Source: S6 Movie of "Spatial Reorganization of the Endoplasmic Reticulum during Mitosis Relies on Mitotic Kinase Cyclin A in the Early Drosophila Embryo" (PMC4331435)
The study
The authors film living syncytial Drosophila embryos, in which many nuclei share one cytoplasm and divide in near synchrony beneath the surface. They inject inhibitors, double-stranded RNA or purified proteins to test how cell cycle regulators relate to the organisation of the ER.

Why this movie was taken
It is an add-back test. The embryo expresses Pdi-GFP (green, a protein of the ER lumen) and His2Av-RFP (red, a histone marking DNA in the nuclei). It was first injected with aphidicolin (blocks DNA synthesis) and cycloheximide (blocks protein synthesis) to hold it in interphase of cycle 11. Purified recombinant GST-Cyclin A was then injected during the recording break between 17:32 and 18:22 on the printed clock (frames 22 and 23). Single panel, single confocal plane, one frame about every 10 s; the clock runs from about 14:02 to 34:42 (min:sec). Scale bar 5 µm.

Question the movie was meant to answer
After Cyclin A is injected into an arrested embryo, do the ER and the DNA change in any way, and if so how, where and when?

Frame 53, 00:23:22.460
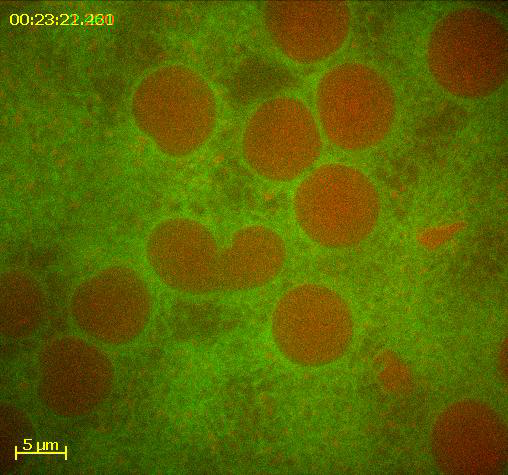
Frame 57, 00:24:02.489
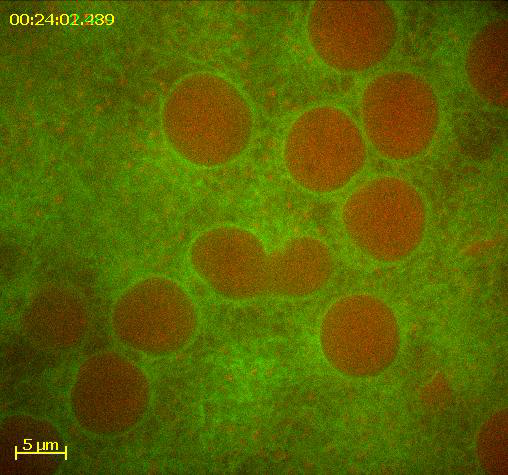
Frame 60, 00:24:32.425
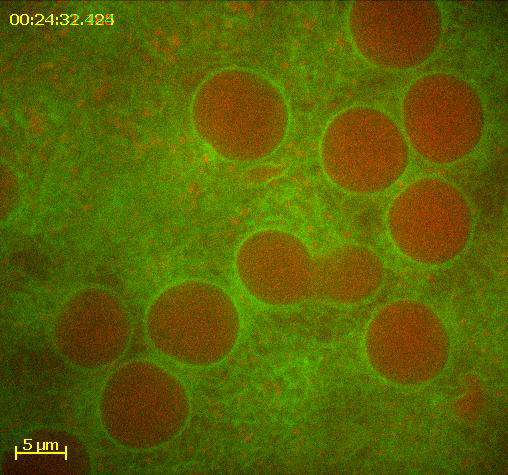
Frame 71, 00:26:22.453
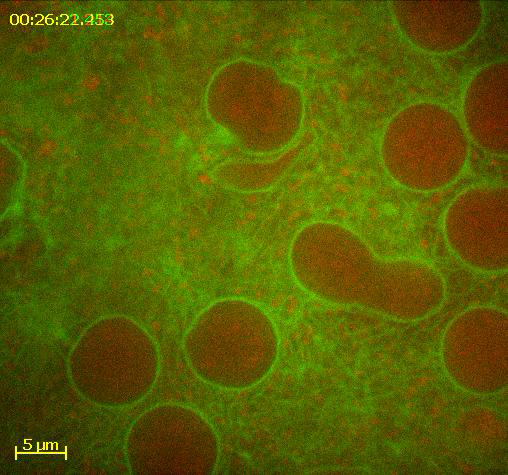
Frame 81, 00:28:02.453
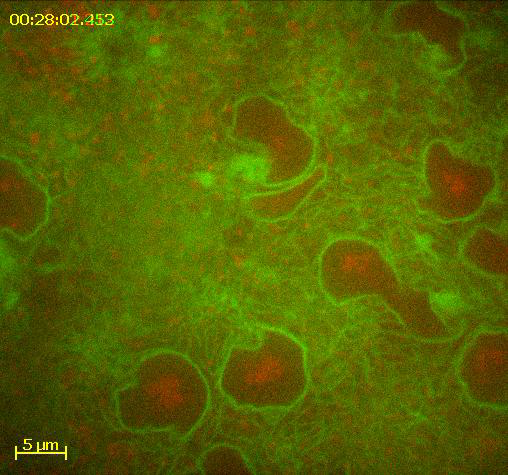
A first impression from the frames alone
Gradual ER gathering, then an almost simultaneous change in the nuclei. Seen in the frames and in ratios from the notes: Pdi-GFP rims rise gradually from about 22:30 to 24:32, while His2Av-RFP stays diffuse. Diffuse histone then falls in most nuclei from about 25:30, and denting and mottling follow at 26:22. Inference: ER recruitment may follow low, rising Cyclin A-Cdk1 activity, while the nuclear events wait for a threshold. The replication block may also delay the DNA selectively. A slow focal change probably contributes to part of the rim rise.

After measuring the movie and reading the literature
ER rings form before DNA visibly condenses
In one arrested fly embryo given Cyclin A, internal membrane gathered around nuclei one to three minutes before their DNA visibly condensed (5 of 5 nuclei that could be timed), whereas in an untreated embryo the DNA usually changed first.

The decisive tests of cause are missing: there is no movie of Cyclin A without aphidicolin, no GST movie and no Cdk1 sensor. What follows is one embryo.

About five and a half minutes after the Cyclin A break, a ring of Pdi-GFP appears around the nuclei. It is absent to frame 52, starts at 54-56 and plateaus near 68-70 [14,19]. DNA texture is flat until frame 70. The ring precedes mottling in 5 of 5 nuclei that could be timed, but only three were followed from before the rise. Three of nine tracks had no clear ring when they left the field at frames 61-66 [14]. Mottling spans about 30 s and denting about 60 s. Diffuse histone excess falls 39-51% in 4 of 4 nuclei between frames 64 and 72 [33]. The first reader's sequence is therefore real, with later start and end times for the ring.

The focal plane shifted just as the ring began, as the reader feared. Sections of matched sharpness and size nevertheless had no ring before frame 43 and a clear one at frames 62-69 [14]. Focus may set the apparent start and synchrony.

In untreated cycle 10, mottling precedes a strong ring in 11 of 11 nuclei, but in only 8 of 11 at a lower threshold [19]. Mottling leads denting by 130-170 s there and by 0-50 s after Cyclin A. The ring's lead over denting is longer after Cyclin A at the strict threshold, but overlaps at the lower one. Cycle 11 was not timed per nucleus; a broad rim measure rises there before texture does, probably from ER islands, while the thin ring comes late by eye [15,17]. So the firmest difference is a late DNA change, rather than an early ER change. That fits selective delay by the replication block. It also fits condensation masked by soluble histone until the nucleus leaks. A fixed low-ER, high-DNA threshold order is not supported by cycle 10, yet not excluded.

Specificity for Cyclin A is uncertain for the early ring. Late plain arrest stays flat [33], but the GST control figure shows rings and clumped DNA without mitosis [22,28], and cyclin-depleted nuclei gain visible rings late [34]. Steep growth into denting and spindle-like ER is what distinguishes this embryo.

The paper displays the sequence in Fig 8B, in one of these nuclei [21], and says chromosomes 'eventually' condensed; passages read do not measure the lag or compare its order [20,25]. Prophase ER gathering before breakdown is known in this embryo [39], and early and late mitotic steps separate in human cells [38]. This is a quantified new case of a known kind.

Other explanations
1. Focus drift creates the rim. For: sharpness and area change at f54, with rim onset. Against: matched sections earlier had no rim; growth continues to f68 [14]. About 5-10% as sole cause; it may set the exact start and the synchrony.
2. Rims come from prolonged arrest, GST or injection rather than Cyclin A. For: the GST control (S5A) shows green rims at 5:00-20:00 with clumping DNA and no mitosis, though the caption says no change [22,28]; S5 nuclei gain visible rims late [34]. Against: late S3 stays flat [33]; S6 growth is steep and runs into denting and spindle-like ER. About 20% for the early part of the rim.
3. One graded Cdk1 signal with a low ER and a high nuclear threshold. For: slow, then fast kinetics. Against: in S1 cycle 10 the strong rim follows DNA in 11 of 11; weaker at the lenient threshold (8 of 11) [19]. About 25%.
4. Condensation starts earlier but is masked by soluble histone in swollen nuclei and unmasked by leakage. For: mottling appears just as diffuse signal falls in 4 of 4 nuclei [33]. Against: texture is detectable in S3 arrested nuclei of higher contrast (CV 0.10-0.12) [16], but S3 already has clumps, so this is not a full test. About 30%; it would make the 'delay' partly apparent.

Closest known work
Nearest, PMC4331435 (opened): the same movie; Fig 8B displays the order. Left as new: the measured lag, the focus control, and the shortened DNA lead before denting compared with S1 cycle 10.
PMC6932760 (opened, passages): ER gathers at the envelope in prophase before NEB; Rtnl1 enriches at poles over 0-540 s before a fast bulk ER rise. Same: gradual then fast. Differs: normal mitosis, no cyclin add-back, no DNA delay.
PMC7265243 (opened, passages): human cells; prophase can occur without NEB. Same: early and late steps separate. Differs: condensation is an early step; ER not followed.
PMC10690056 (opened, passages): ER intensity rises about 50% in fly prophase/metaphase; no cyclin test.
PMC12310531 (abstract only): fission yeast, CDK first active in the nucleus.
Chk1 restraint of nuclear Cdk1 in fly embryos is recalled only; searches [24,29,35,36] did not return it.

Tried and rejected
Focus, bleaching and saturation as full explanations [3,14]. The first tracker lost or mixed nuclei and was replaced by an edge-aligned profile [8,13]. The S5 rim metric (0.00-0.02) missed rims visible by eye, so it is not used as a negative [33,34]. The broad rim metric is affected by dark gaps between ER islands in S1 cycle 11 and early S3 [15,16]. My first report mixed rim thresholds (+0.05 in S6, +0.1 in S1); both movies are now compared at each threshold.

